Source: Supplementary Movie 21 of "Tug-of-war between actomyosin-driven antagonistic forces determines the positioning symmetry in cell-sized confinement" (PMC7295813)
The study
The authors enclose metaphase Xenopus egg extract, a cell-free cytoplasm, in lipid-bounded droplets in oil, squeezed between PDMS-coated glass slides. Nocodazole blocks microtubule polymerization. They test how actomyosin in the bulk and at the boundary affects the position of a single nucleus-like body of accumulated cytoplasmic material, which they call the "cluster".

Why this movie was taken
It belongs to experiments changing the droplet surface. The VCA domain of WASP (constitutively active) is anchored to the boundary lipids through a histidine tag, to recruit and activate Arp2/3 there and so promote actin polymerization at the surface. Single panel, one fluorescence channel in yellow; this is probably TMR-LifeAct, which labels actin filaments, but no detailed caption was available to confirm it. The clock shows minutes:seconds, from 0:00 to 3:00 over 61 frames, about 3 s apart. What 0:00 marks, the scale bar length and the microscope type are not stated in the text available.

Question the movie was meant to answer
When Arp2/3 is activated at the droplet boundary, what happens over time to the droplet, the cluster and the actin signal?

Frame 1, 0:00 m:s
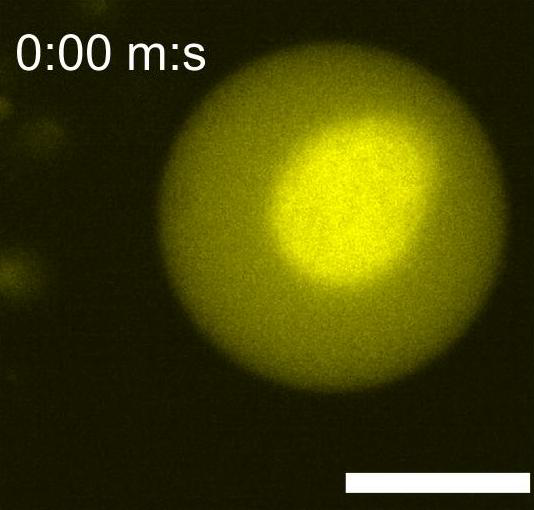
This droplet is a cell-sized compartment of metaphase egg cytoplasm in which actin filaments assemble, myosin II slides and compacts them, and disassembly factors return actin to the soluble pool. In similar extract droplets, this cycle drives contractile flows or waves that sweep membranes and other material into a single cluster. With microtubules blocked by nocodazole, the cluster's position should depend mainly on actomyosin: contraction in the bulk can drive it inward, while network linked to the boundary can pull it outward. Anchoring VCA to the boundary lipids should activate Arp2/3 there and nucleate branched actin, testing whether a more active surface shifts that balance or deforms the droplet.

At 0:00 the cluster has already formed and lies in the interior, only modestly off centre and well clear of the boundary. It is slightly elongated, which may reflect uneven contractile stress. If the probe is LifeAct, its strong signal there suggests concentrated F-actin, and the even, dimmer signal around it reflects free probe plus sparse or unresolved filaments. The boundary is round and shows no bright actin rim, so surface tension dominates its shape and any VCA-driven cortex is not yet detectable. A single frame cannot show flow.

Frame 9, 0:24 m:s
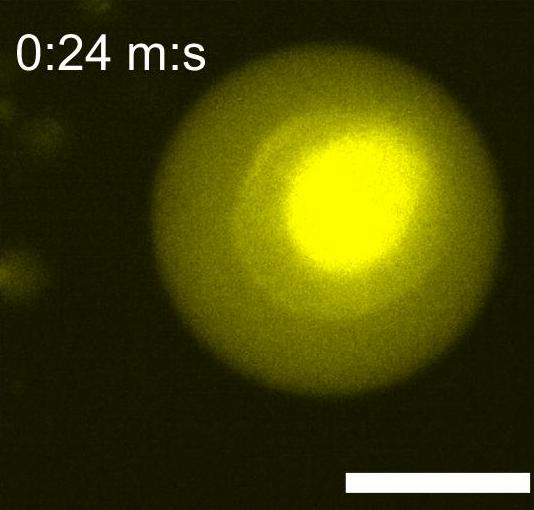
The actomyosin network is compacting around the cluster, and a second contraction follows behind it. From 0:00 to 0:15 the dense body shrinks by about 5% in area and brightens, as expected if myosin II pulls filaments together while fluid escapes through the mesh. So the bright body at 0:00 was probably a core plus network still collapsing onto it.

From about 0:12 the cytoplasm brightens, and around 0:15 an edge forms close to the droplet boundary. It is a faint arc on one flank at 0:18 and a sharper ring that has moved inward by 0:24, leaving dimmer cytoplasm outside. This is probably the edge of a newly assembled network contracting; periodic waves in similar droplets also start at the boundary (PMC13639344). The ring's gap to the cluster is widest on the side facing the farther boundary, so uneven pulling is possible.

As the edge launches, the boundary farthest from the cluster is drawn inward by about 4% of the droplet's radius and the droplet shifts slightly toward the cluster's side. At 0:21 this reverses, and the droplet starts moving away from the cluster. Network that first pulls on the surface and then detaches could do this, but attachment itself is not visible. There is no bright rim, so any VCA contribution to the wave remains unproven.

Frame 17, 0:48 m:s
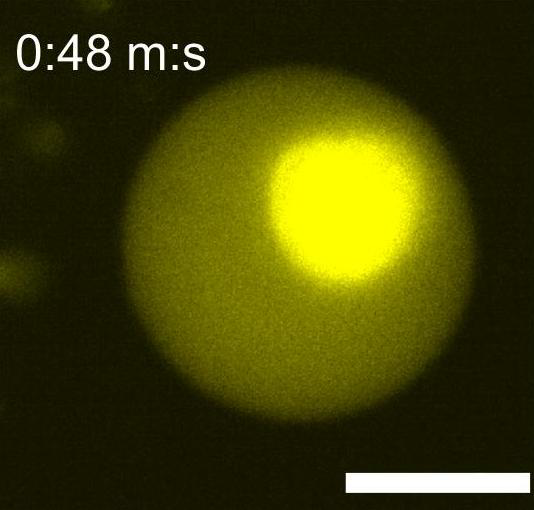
The contracting network completes its collapse onto the cluster while the whole droplet moves away from it. The ring closes quickly from 0:24 to 0:33, then slows as it merges into a rounder bright body by 0:48, as expected if the actomyosin gel stiffens as it is compressed. Signal saturation prevents judging how much actin has been added. No new ring has appeared by 0:48.

The reversal at 0:21 was the start of sustained displacement: the droplet travels about a fifth of its radius while neighbouring objects stay put, ruling out stage drift. The cluster follows by only about a twenty-fifth of that radius, so it sits closer to the trailing boundary. Network contracting toward this off-centre cluster may rub against the surface and push the droplet the opposite way. In similar squeezed extract droplets, migration opposite to the actin waves required mechanical coupling between actin and the membrane (PMC13639344), which surface VCA could supply here; an external oil flow could also contribute. Because the droplet itself moves, the growing offset need not mean that VCA-nucleated actin pulls the cluster outward, and no bright rim supports that.

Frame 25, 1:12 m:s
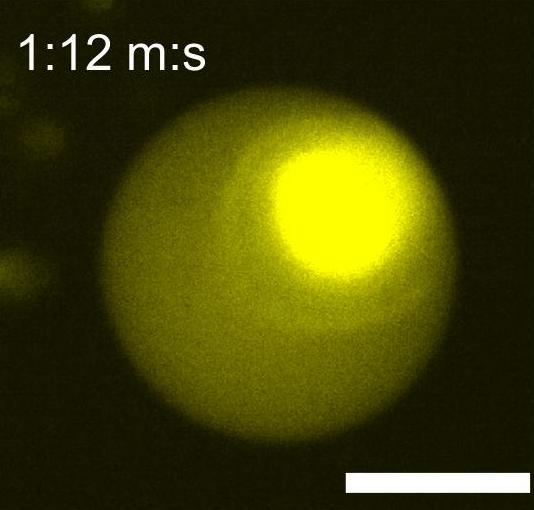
The actomyosin network launches another contraction about 45 s after the previous one, supporting the reading of repeated waves of actin assembly and myosin-driven collapse. While the last network finishes compacting into a slightly smaller dense body, a new faint edge forms near the boundary around 1:00 and moves inward by 1:12, leaving dimmer cytoplasm outside.

This edge is open on the side where the cluster lies nearest the boundary, and signal there rises across the whole gap by 1:09 to 1:12, although it still falls off toward the surface. That could be network bridging cluster and boundary, perhaps fed by VCA-activated Arp2/3, or network and cluster glow crowded into a narrowing space; there is still no rim around the rest of the droplet. In related droplets, waves from the cluster's side are quickly absorbed while those from the opposite side keep travelling (PMC13639344), which would give the same open shape.

The droplet nearly pauses at 0:57, then moves about three times faster as the new edge leaves the boundary, while the cluster barely moves relative to the surroundings. This timing favours contraction-driven friction at the surface over steady oil flow, but does not prove it.

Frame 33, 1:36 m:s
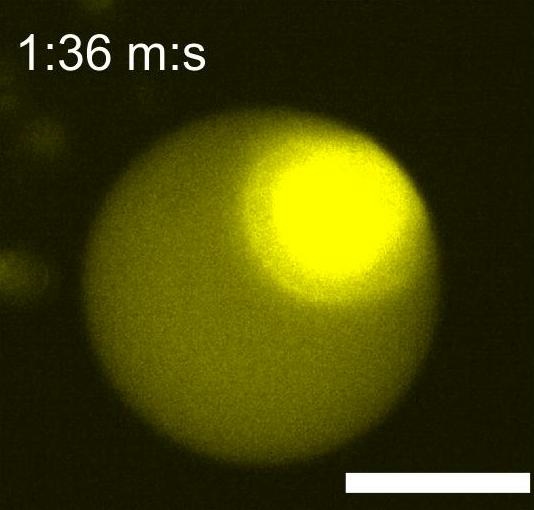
The contracting network is closing on the cluster while the droplet's own movement brings its trailing boundary up against that compacting mass. The edge launched around 1:00 tightens and brightens most quickly up to about 1:24, then creeps inward as a dense shell around the core, slowing as in the previous wave. No new wave has started by 1:36.

The droplet travels roughly another sixth of its radius, slowing as the shell closes, while the cluster stays almost fixed relative to the surroundings. This matching slowdown strengthens the case for contraction-driven friction on the surface, though slowing oil flow could look similar.

Intense signal now reaches the boundary beside the cluster, so the shell remains open there. Network is probably pressed against or attached to the surface, and VCA-activated Arp2/3 could be thickening it locally. The boundary over this contact begins to curve more tightly than the rest of the droplet, a slight bulge that glow from the bright mass may exaggerate. The signal stays confined to this contact, with no rim elsewhere, and the advancing surface meeting a dense gel could produce the bulge, so neither outward pulling nor VCA-specific assembly is shown.

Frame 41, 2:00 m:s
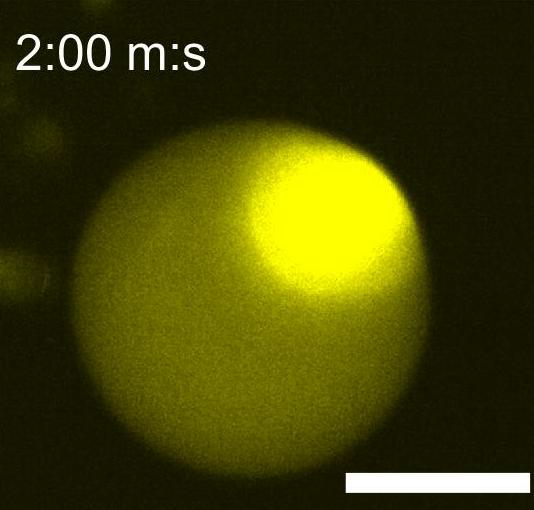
The actomyosin network finishes its collapse and, with no wide gap left beside it, ends as one dense mass against the boundary. Between 1:36 and about 1:51 the shell tightens only slightly but brightens until it merges with the core, so the saturated body's apparent growth mainly reflects network packing onto the cluster. From then on, intense signal extends right up to the adjacent surface, now a broad contact.

The droplet advances only about a tenth of its radius, mostly early, and is slowest at about 1:54, so its motion fades along with the contraction. The cluster shifts somewhat less relative to the surroundings, which means the trailing boundary is still closing on it.

The contact contour now forms a distinct bulge: by 1:48 its radius of curvature is about a tenth smaller than before contact, more than glow alone should produce. Attachment, with Arp2/3 adding branched actin there, is plausible but unproven without a rim elsewhere; a stiff gel resisting the advancing surface could do the same.

A very faint new edge is just forming near the boundary on one flank by 1:57 to 2:00, about a minute after the last launch rather than 45 s. The rhythm is therefore not regular, and surface contact may have altered it.

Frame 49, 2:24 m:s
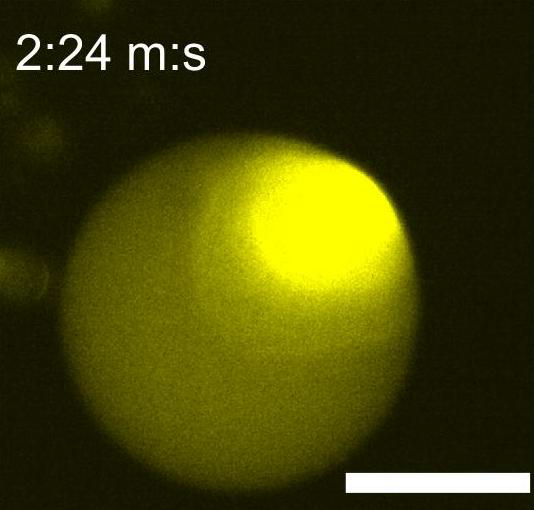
The extract launches another actomyosin contraction, so surface contact has not stopped the cycle of network assembly and collapse. The weak arc that began near the boundary around 2:00, about a minute after the previous launch, is clear by 2:03 to 2:09 on the cluster's interior side. By 2:24 it has moved inward, more slowly than the previous edge, as a fainter, broader crescent, leaving dimmer cytoplasm outside and remaining open toward the contact. The lengthening delay could reflect network held at the surface or slower actin recycling.

The droplet moves again by about a tenth of its radius, speeding up modestly as this edge leaves the boundary, further evidence for coupling between contraction and propulsion. Its trailing boundary advances on the bright mass, whose inner side barely shifts, and the saturated region narrows; this probably combines squeezing against the surface with continued compaction or some disassembly.

The bulge over the contact keeps nearly the same curvature while the surface moves on, so it is a maintained shape rather than a passing flicker. VCA-driven branched actin could anchor or push there, but a stiff gel resisting the advancing surface could do the same.

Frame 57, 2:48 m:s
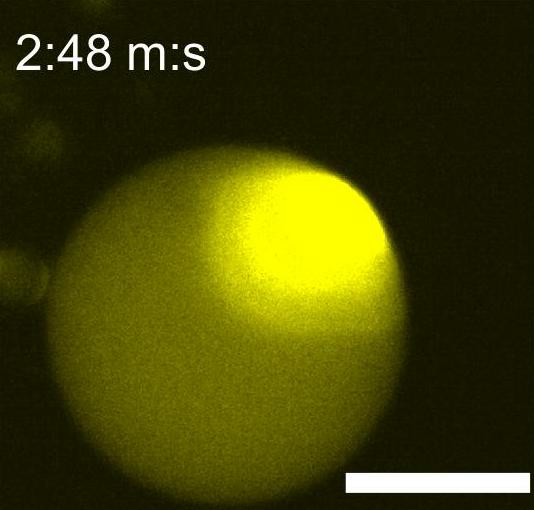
The actomyosin network is gathering into a broad, open shell against the trapped cluster. The faint crescent brightens as it draws inward, fastest until about 2:33 and more slowly afterward, as expected if myosin packs filaments into a stiffening gel. This supports reading the crescent as a contracting network rather than diffuse glow. The shell still opens toward the boundary and, by 2:48, has not merged with the core.

The droplet advances another tenth of its radius without clearly slowing, even as the crescent does, so contraction and propulsion are not matched moment to moment; a persisting surface flow or external oil flow could contribute. The advancing trailing boundary now appears to carry the bright mass along: the mass's outer side keeps pace with the boundary, while its inner side follows only about half as far, consistent with further squeezing, although the brightening shell blurs that inner limit.

The bulge persists with the same curvature as the boundary moves, supporting a real deformation. VCA-driven actin could stabilize it, but there is still no rim elsewhere, and pressure from the compacted gel remains sufficient as an explanation.

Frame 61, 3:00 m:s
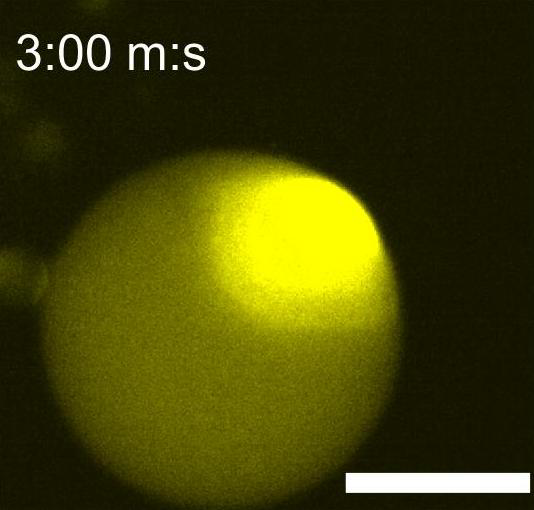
The contracting actomyosin network keeps packing onto the cluster, now pinned against the trailing boundary. From 2:48 to 3:00 the shell draws in slowly, brightens and gains a sharper inner edge, but it remains open toward the contact and has not merged with the core by the last frame.

The droplet advances another twentieth of its radius, roughly holding its earlier pace. The bright mass now moves with its boundary instead of staying behind, and its saturated inner side shifts about as far, although shell brightening contributes to that. This suggests mechanical coupling at the contact by compression, attachment or both. The bulge holds its shape, as expected if a stiff gel resists surface tension there.

Over three minutes, repeated contractions accompany the cluster's change from interior to boundary, largely because the droplet moves past it. In related droplets, tethering WASP to the boundary lipids was enough to restore polarity and migration (PMC13639344), so stronger actin-surface coupling by VCA is a reasonable explanation here. Without a visible rim or a VCA-free comparison of this droplet, its contribution remains unproven.

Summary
Metaphase egg extract behaves here as a contractile fluid: actin filaments assemble, myosin II probably pulls them together, and turnover likely supplies actin for the next round. With microtubules blocked, this cycle is the likely main driver of cluster position. At 0:00 the cluster lies inside a round droplet, modestly off centre, with network still collapsing onto it. New contracting edges form near the boundary at about 0:15, 1:00 and 2:00. The first becomes a ring around the cluster; the later ones stay open toward the nearest boundary. The first two collapse onto the core by about 0:48 and 1:51, and the last is still closing at 3:00.

As the first edge launches, the droplet shifts slightly toward the cluster's side, then from 0:21 it moves steadily the other way. It travels about nine-tenths of its radius, while the cluster moves only about a third as far. The trailing boundary therefore catches up with it: signal rises across the gap by 1:12, contact is broad by 2:00, and from about 2:48 cluster and boundary move together. The surface starts to bulge over the contact around 1:36 and keeps a nearly constant shape from about 1:48.

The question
The movie answers this partly. It shows clearly what happens in this VCA droplet: the cluster goes from interior (0:00, 0:48) to boundary (1:36 to 3:00), the droplet moves and deforms locally (1:48, 3:00), and the probable LifeAct signal concentrates in the cluster, contracting shells and contact. It does not show that boundary Arp2/3 caused this. No bright rim appears around the rest of the surface, although a thin cortex could be hidden by the diffuse signal. Saturation also hides actin changes in the core. Attachment and outward pulling are plausible, but the droplet's motion past the cluster could bring them together without either. In another recording from this study (Supplementary Movie 11, no VCA mentioned), a cluster moves toward the edge over three minutes while its droplet shifts by less than a tenth of its radius, so reaching the edge does not require the droplet to travel. Work on related droplets found that actin-membrane coupling, including lipid-tethered WASP, favours peripheral clusters and droplet migration (PMC13639344), and that a surface-localized actin nucleator makes larger droplets polar (PMC7173961). That makes a VCA effect likely, but a matched VCA-free comparison is needed.

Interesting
1. The droplet nearly pauses just before the second and third launches (0:57, 1:54) and speeds up as each edge leaves the boundary, although it does not slow with the last shell after 2:24. Off-centre contraction may push it through surface friction; oil flow is an alternative, but it would not explain this timing. Related droplets migrate opposite to their actin waves in a contractility-dependent way (PMC13639344). Confidence: moderate. Test: track oil beads and droplet speed with and without myosin inhibition, and vary surface friction.

2. The interval between launches lengthens from about 45 to 60 s as the cluster reaches the boundary. Network held at the contact could deplete recyclable actin or change the wave's geometry; ageing extract could do the same. Confidence: low, with only two intervals. Test: longer recordings comparing centred and boundary clusters, with photobleaching to measure turnover.

3. The boundary bulges over the contact, curving about a tenth more tightly than before contact. Compacted gel may be stiff enough to resist surface tension, or branched actin may anchor or push there. Confidence: moderate that the shape is real, since glow alone should tighten the contour less; low on cause. Test: label the lipid boundary and Arp2/3, inhibit Arp2/3 with CK-666, and sever the contact by laser to see whether the cluster recoils.

